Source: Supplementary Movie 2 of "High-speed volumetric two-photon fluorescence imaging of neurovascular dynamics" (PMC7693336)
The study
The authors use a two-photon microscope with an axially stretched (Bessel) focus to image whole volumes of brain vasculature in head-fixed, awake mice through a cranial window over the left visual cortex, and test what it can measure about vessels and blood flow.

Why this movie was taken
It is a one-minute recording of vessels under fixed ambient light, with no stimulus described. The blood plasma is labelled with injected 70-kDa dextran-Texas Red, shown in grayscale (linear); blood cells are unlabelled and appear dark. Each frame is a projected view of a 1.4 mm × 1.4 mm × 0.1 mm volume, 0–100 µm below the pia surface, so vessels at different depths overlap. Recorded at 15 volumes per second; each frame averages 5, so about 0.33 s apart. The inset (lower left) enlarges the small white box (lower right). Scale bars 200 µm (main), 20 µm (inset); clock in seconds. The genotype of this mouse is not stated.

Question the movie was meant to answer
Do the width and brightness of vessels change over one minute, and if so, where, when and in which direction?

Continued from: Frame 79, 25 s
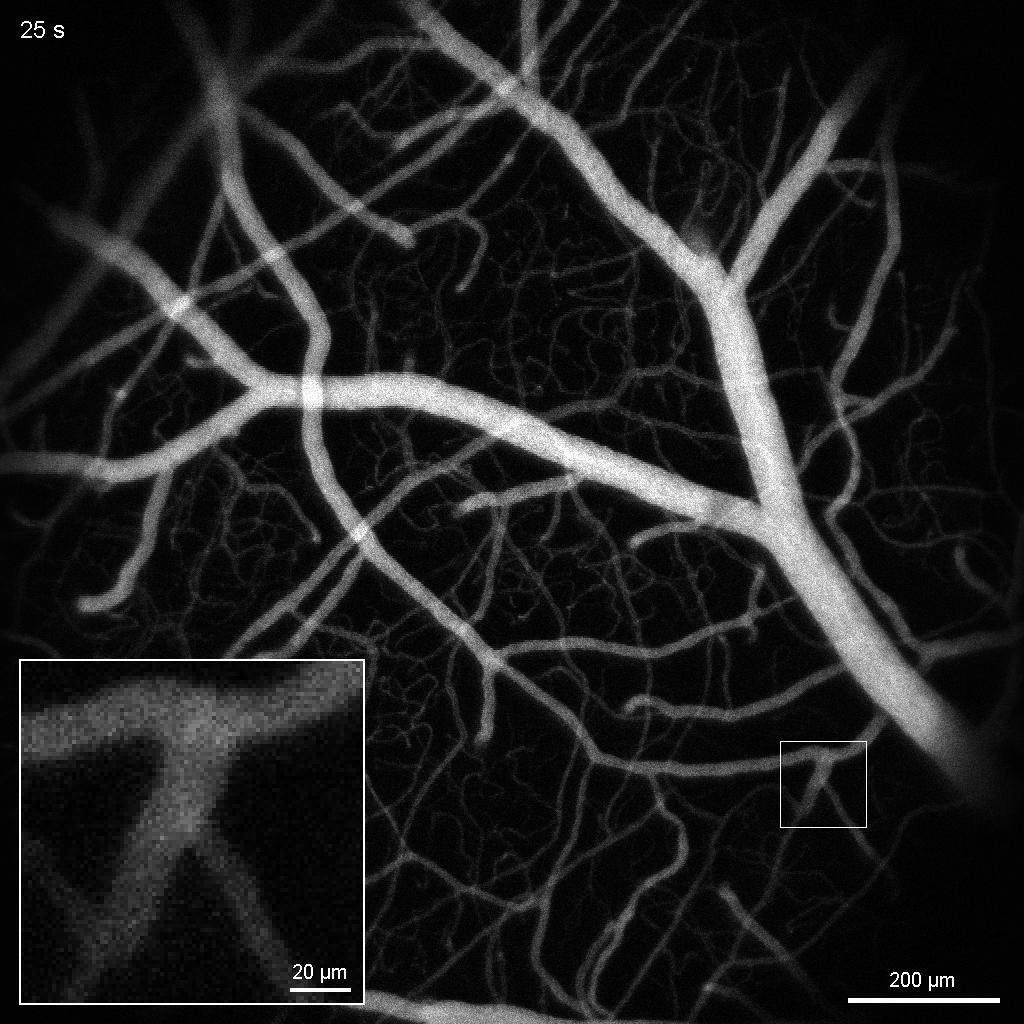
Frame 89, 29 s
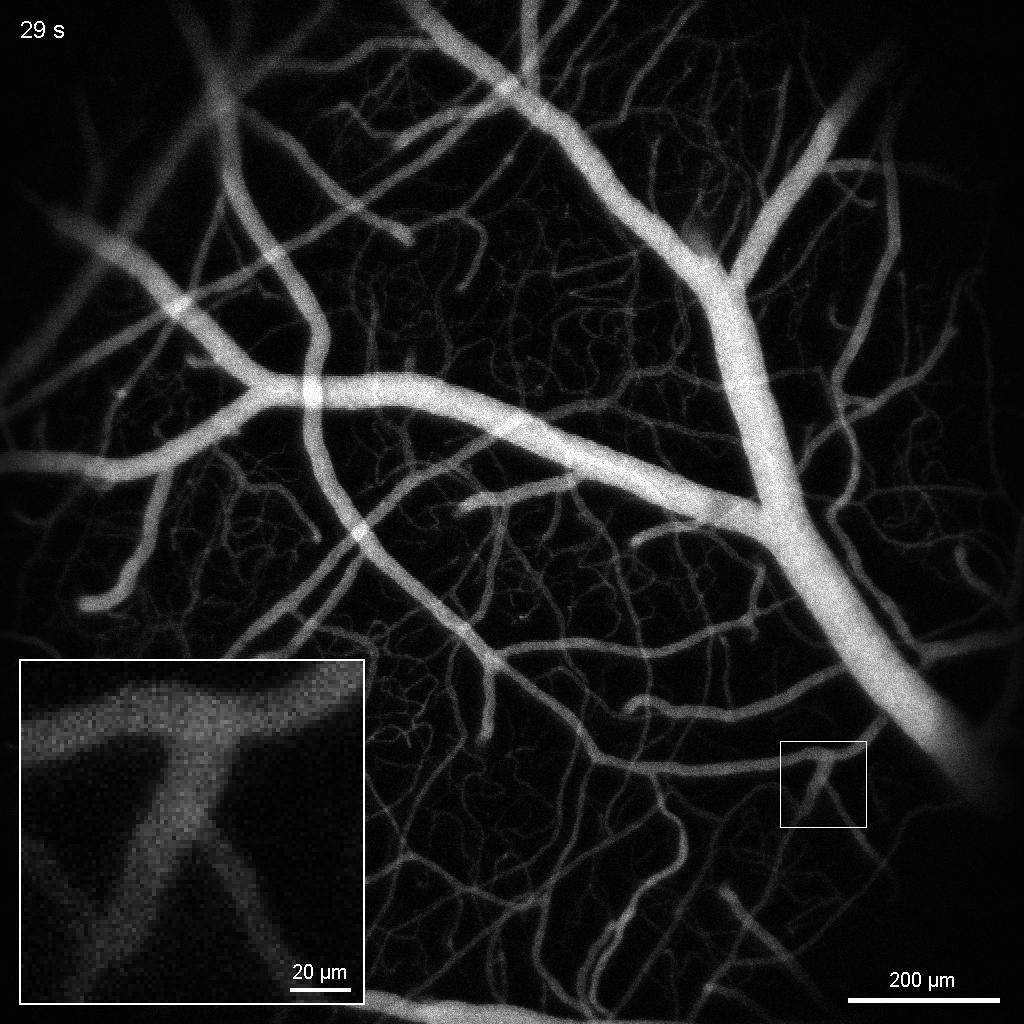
The arterial branches at the boxed junction finish their third relaxation and start a fourth constriction. The parent vessel and its stouter branch stay wide and full to about 27 s. By 29 s both, and the stem, have slimmed by roughly 1.5–2 µm and dimmed, while the finer side branch loses about half a micrometre. The long upstream arteriole, which relaxed less this time, narrows by only about 1 µm, and the arteriole beyond the venous trunk by 1.5 µm. The trunk holds its calibre.

Smooth muscle is probably raising its calcium and tension again. Constrictions have now begun near 8–9, 15, 21–22 and 27–28 s, and this 6–7 s spacing fits vasomotion near 0.15 Hz better than irregular bouts of arousal, though regularly repeated movement is not excluded. The smaller swing far upstream shows that segments can share timing while differing in depth, as expected if each stretch of muscle adds its own gain to a common signal.

Capillary clarity rises by about two percent at most, so a brain shift remains a minor contributor to the dimming.

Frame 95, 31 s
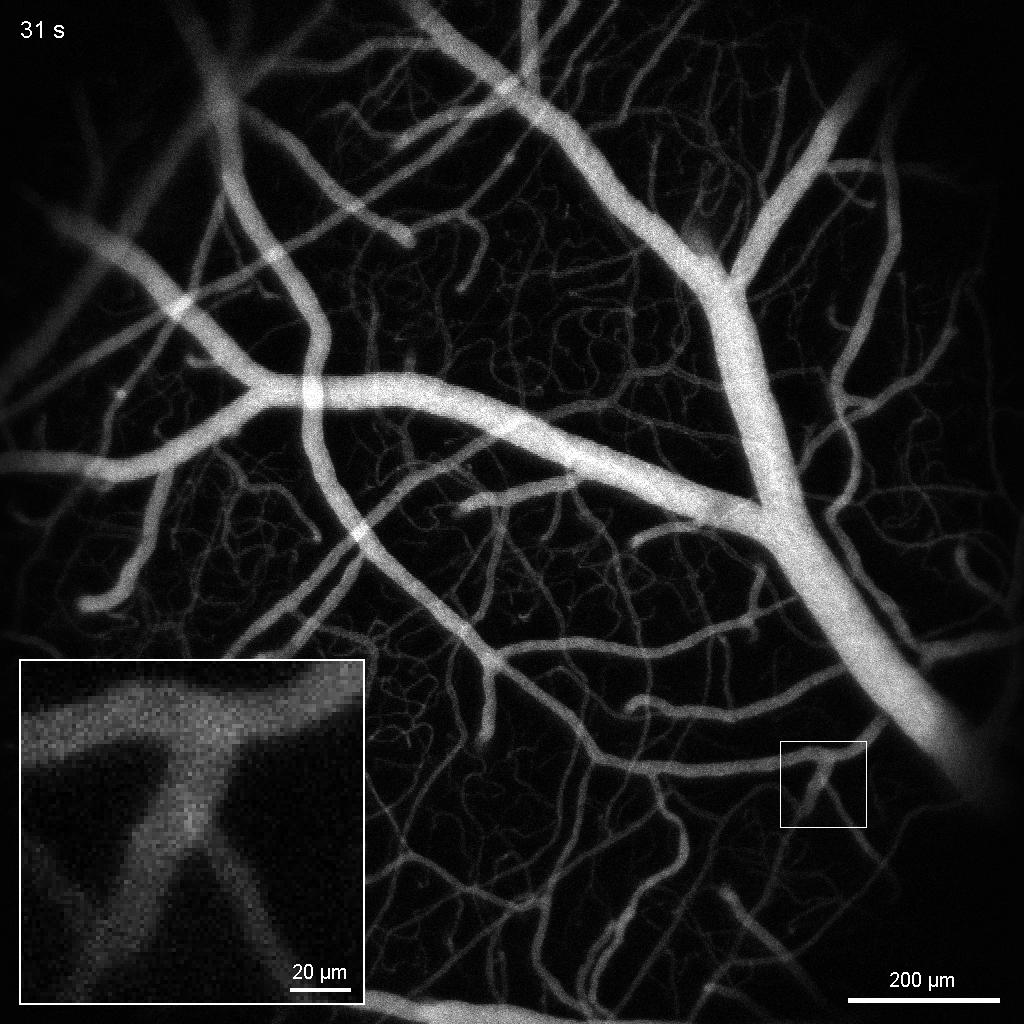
The arterial branches at the boxed junction end their fourth constriction and begin to relax. The parent vessel is slimmest near 29 s, then refills gradually. By 31 s it is roughly 2 µm wider, most clearly in the stretch before the branch point, and holds more labelled plasma. The stem and stouter branch gain about 1 µm, and the finer side branch barely changes. The long upstream arteriole and the one beyond the venous trunk each widen by about 1 µm, so even this mild relaxation is shared, while the trunk stays within about a micrometre of its calibre.

Smooth-muscle calcium and tension are probably falling again, letting pressure stretch the wall. Low points now lie near 11, 18, 24 and 29 s, with the last interval a little shorter than the others. This fourth reversal supports vasomotion near 0.15–0.2 Hz across the arterial tree, although regularly repeated movement or arousal is still not excluded.

The capillary bed keeps its clarity while the arterioles refill, which again makes brain shift a weak explanation for the calibre swings.

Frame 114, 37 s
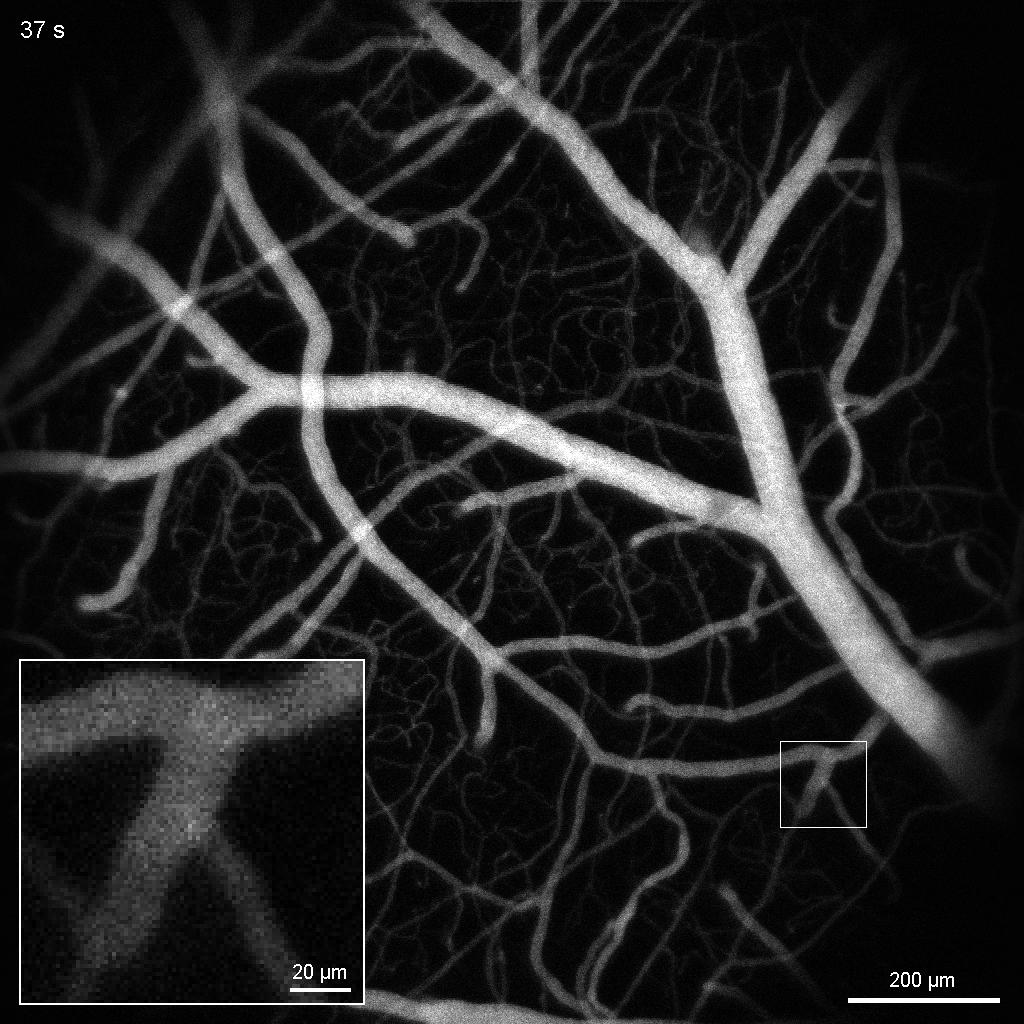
The arterial branches at the boxed junction complete another, fifth constriction and then relax further than at any time so far. The parent vessel and its stouter branch are full near 31–32 s and slim and dim through about 34–35 s. By 37 s the parent is nearly 5 µm wider than at its low of 13 µm, the stouter branch about 4 µm, the stem about 3 µm and the finer side branch over 1 µm. The long upstream arteriole widens just as strongly, from about 19.5 to over 23 µm, and the arteriole beyond the venous trunk by about 3.5 µm. The trunk does not widen.

Low points now lie near 11, 18, 24, 29 and 35 s, spaced about 5–7 s. Smooth-muscle calcium is probably cycling. Endothelial gap junctions carry dilation along mouse cortical arteries at about 4 mm/s (PMC12337775), fast enough to unite this whole field within one frame, but arterioles on both sides of the vein would also rise together under a shared neural or arousal input. The unusually large relaxation now under way makes such an input more likely, and should lower resistance across the field.

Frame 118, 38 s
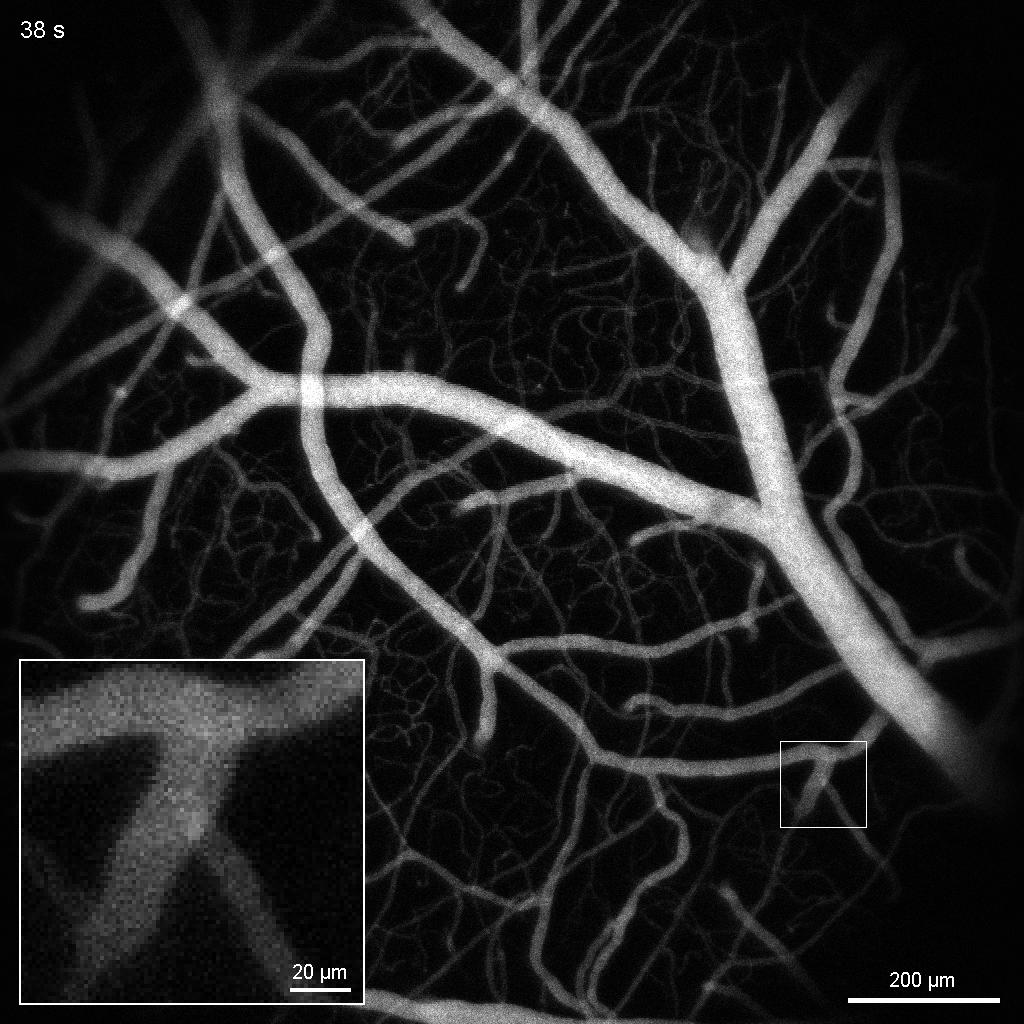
The arterial branches at the boxed junction finish relaxing and reach their widest calibre so far. The parent vessel gains nearly another micrometre to almost 19 µm, the stem reaches nearly 23 µm and the stouter branch nearly 21 µm, while the finer side branch does not change clearly. The long upstream arteriole tops out near 24 µm and the arteriole beyond the venous trunk near 20 µm, both at about 38 s. Widening has stopped by the end of the interval, but the next constriction is not yet clear. The trunk is at most a micrometre slimmer than usual, so it does not share the dilation.

Smooth-muscle tension is probably near its low point, with wall tension and blood pressure briefly in balance throughout the visible arterioles. Earlier wide phases lasted about one to two seconds and constrictions began every 5–7 s, so this pause fits the proposed rhythm and would predict narrowing near 39–40 s. A longer plateau would instead favour a sustained dilation, perhaps from unrecorded arousal or movement.

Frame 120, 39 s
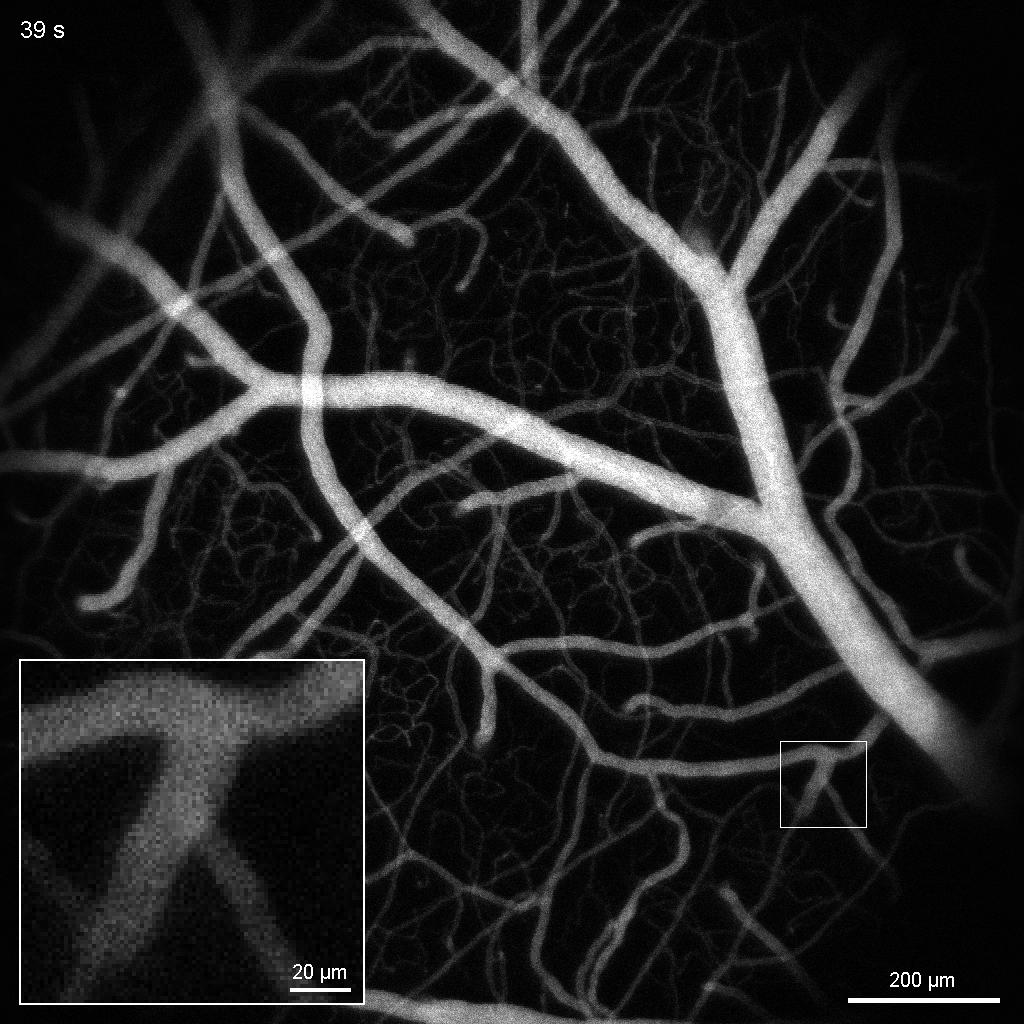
The arterial branches at the boxed junction leave their relaxed peak and start a sixth constriction. Within about two-thirds of a second the parent vessel slims by roughly 2 µm, and the stem and stouter branch by 1–1.5 µm, all dimming; the finer side branch loses about half a micrometre. The long upstream arteriole and the arteriole beyond the venous trunk each lose about 1.5 µm in the same two frames, so the constriction begins almost at once across the visible arterial supply. The trunk keeps its calibre.

Smooth-muscle calcium and actomyosin tension are probably rising again. The timing matches the narrowing predicted for 39–40 s, which favours vasomotion near 0.15–0.2 Hz over a sustained dilation, although regularly repeated movement or arousal is still possible. Onset within a frame or two at sites several hundred micrometres apart requires either fast electrical conduction along the walls or a common input.

The capillary bed changes in clarity by only about one percent, so a brain shift contributes little.

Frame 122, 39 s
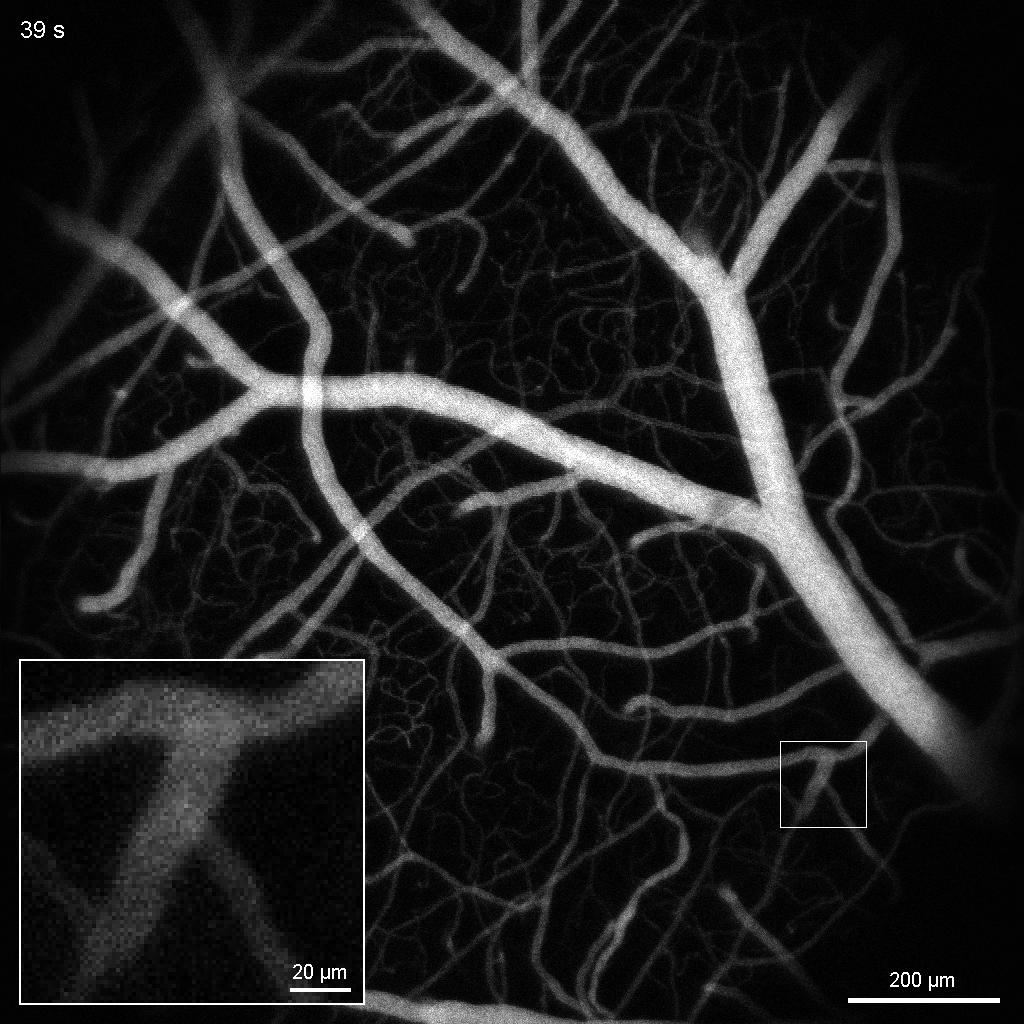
The arterial branches at the boxed junction deepen their sixth constriction quickly. Within about two-thirds of a second the parent vessel narrows by a further 2–2.5 µm, the stem by nearly 2 µm and the stouter branch by more than 1 µm, dimming in successive steps with their edges closing in from both sides. The finer side branch dims and thins too. The long upstream arteriole and the arteriole beyond the venous trunk each lose another 1.5 µm, but the trunk holds its calibre and brightness.

Onset near 39 s fits the predicted rhythm and rules out a sustained dilation here. Smooth-muscle calcium is probably rising together across the visible arterial segments, so resistance should climb over the whole field rather than at one branch.

The drop is quick for smooth muscle, about 2–4 µm per second. A movement artefact is unlikely to mimic it, because the tissue moves sideways by less than a micrometre, the capillaries do not change in clarity, and the veins stay the same while only arterioles narrow.

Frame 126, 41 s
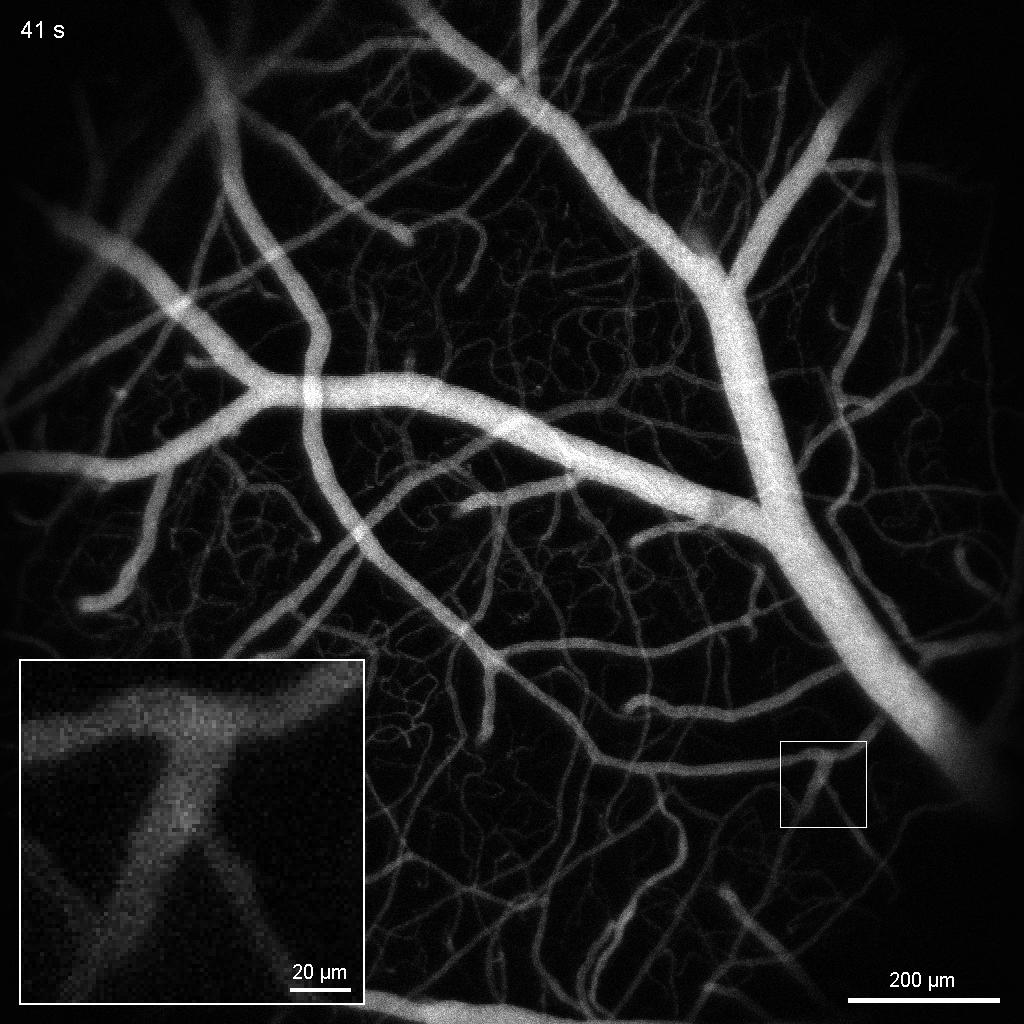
The arterial branches at the boxed junction keep constricting, with no reversal yet. The parent vessel slims by another 2 µm to about 12 µm, the stouter branch by about 3 µm, the stem by nearly 2 µm and the finer side branch by about 1.5 µm. The long upstream arteriole loses about 2 µm and the arteriole beyond the venous trunk about 1.5 µm. The trunk holds its calibre and plasma signal.

Smooth muscle probably still has raised calcium and is shortening. Since the peak at 38 s the parent vessel has lost about a third of its width and the upstream arteriole about a fifth, so the smaller arterioles change proportionally more. By the fourth-power relation, the parent segment's resistance would be roughly six times higher than three seconds ago, although flow is not measured. Electrical coupling through gap junctions could hold the segments together, but so could a shared input, such as waning arousal after the large relaxation.

The narrowing continues over more than a second while the capillaries change little in clarity, so this is sustained contraction rather than an abrupt brain shift.

